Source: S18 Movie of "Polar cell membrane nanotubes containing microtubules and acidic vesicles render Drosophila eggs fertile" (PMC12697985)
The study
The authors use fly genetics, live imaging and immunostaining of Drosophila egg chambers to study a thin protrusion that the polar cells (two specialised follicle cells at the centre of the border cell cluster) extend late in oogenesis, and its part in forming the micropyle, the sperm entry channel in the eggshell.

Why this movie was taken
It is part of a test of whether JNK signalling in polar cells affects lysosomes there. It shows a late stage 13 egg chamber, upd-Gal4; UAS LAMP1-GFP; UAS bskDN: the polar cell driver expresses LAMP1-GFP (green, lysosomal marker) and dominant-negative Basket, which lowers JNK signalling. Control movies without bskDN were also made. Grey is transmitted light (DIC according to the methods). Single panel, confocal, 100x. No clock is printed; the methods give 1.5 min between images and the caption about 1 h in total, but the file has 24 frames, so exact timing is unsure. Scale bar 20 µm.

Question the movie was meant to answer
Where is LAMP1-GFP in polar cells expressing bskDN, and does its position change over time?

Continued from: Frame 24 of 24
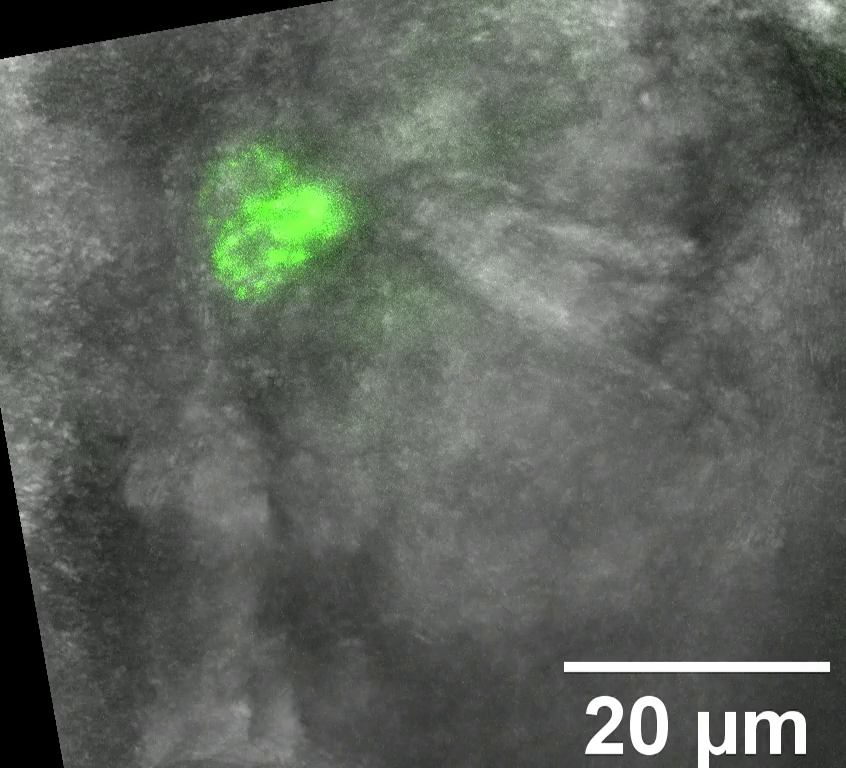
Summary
Late in oogenesis, the two polar cells extend a protrusion that helps shape the micropyle while other follicle cells finish the eggshell. The protrusion must later be cleared, and lysosomes could plausibly help. Here dominant-negative Basket lowers JNK signalling in the polar cells, and LAMP1-GFP reports their lysosomes.

From frame 1 (0 min) to frame 24 (roughly 35–60 min), the polar cells keep most visible LAMP1-GFP in their cell bodies, concentrated between two probable nuclei and the protrusion base. Around the nuclei, rims fade by frame 5 (about 6–10 min), return over frames 7–10 (9–23 min), become clumpy from frame 16 (about 22–39 min), and are grainy at the end. Short-range lysosome movement and changing focus could both contribute. One bright clump stays on the protrusion-facing flank of one nucleus throughout and resolves into two puncta at the end. The protrusion is a faint line about 8–9 µm long at first, with two weak beads that do not move outward; it dims, then all but about 3 µm disappears at frame 19 (27–47 min). No clump is seen entering it. The cluster ends about 15 µm from where it began while nearby tissue moves 10–13 µm the same way, as in an egg chamber that drifts and turns, so this is not migration.

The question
LAMP1-GFP lies mainly in the polar cell bodies, around and between the probable nuclei and toward the protrusion base. Its overall position does not visibly change: frames 1, 10, 19 and 24 all show this. The protrusion holds only about 1% as much signal as the cell bodies at the start, and about half that at the end. The fine pattern changes, but not in one lasting direction.

The movie answers the question partly. Location in the cell bodies is clear. The absence of net export is well supported up to frame 18, while the protrusion is in view; afterwards its outer part is probably out of focus. In the control recorded without bskDN (S16 and S17), the protrusion starts with a similar share of signal, but puncta brighten and spread several micrometres along it, reaching about 1.4–2.6% of the pool. That contrast fits reduced JNK impeding lysosome entry. It rests on one egg chamber of each kind, with different brightness and a near-saturated pool, so this movie alone cannot prove the cause.

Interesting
1. The densest LAMP1 pool repeatedly sits on the protrusion side of the probable nuclei (frames 5, 10, 19, 24). The polar cells may gather lysosomes near a microtubule-organising centre, or hold them at the protrusion's entrance because they cannot be sent on. The asymmetry is fairly certain; the mechanism is a guess. A direct effect of JNK on lysosome motors should not be assumed: in zebrafish axons the adaptor Jip3, but not JNK activity, set lysosome position (PMC3585007). Centrosome and microtubule labels, microtubule disruption and more controls would test it.

2. Grainy LAMP1-GFP surrounds both probable nuclei, and one clump beside a nucleus keeps its place for the whole movie. The grains could mark perinuclear lysosomes, or partly newly made protein in the ER and nuclear envelope. I am confident that the clump lasts, and moderately confident about the rims, not their source. Nuclear and ER markers, an acidic-lysosome dye and unsaturated z-stacks would help.

3. The faint thread is traceable for about 8–9 µm in frames 1–3 and roughly 5–7 µm up to frame 18, but only about 3 µm from frame 19. Marker may withdraw, the protrusion may thin, or it may simply leave the focal plane, which is likeliest, because the loss is abrupt, the pool dims too and the tissue is moving quickly. Confidence in a biological change is low. A membrane marker imaged with LAMP1 in fast z-stacks would distinguish these.

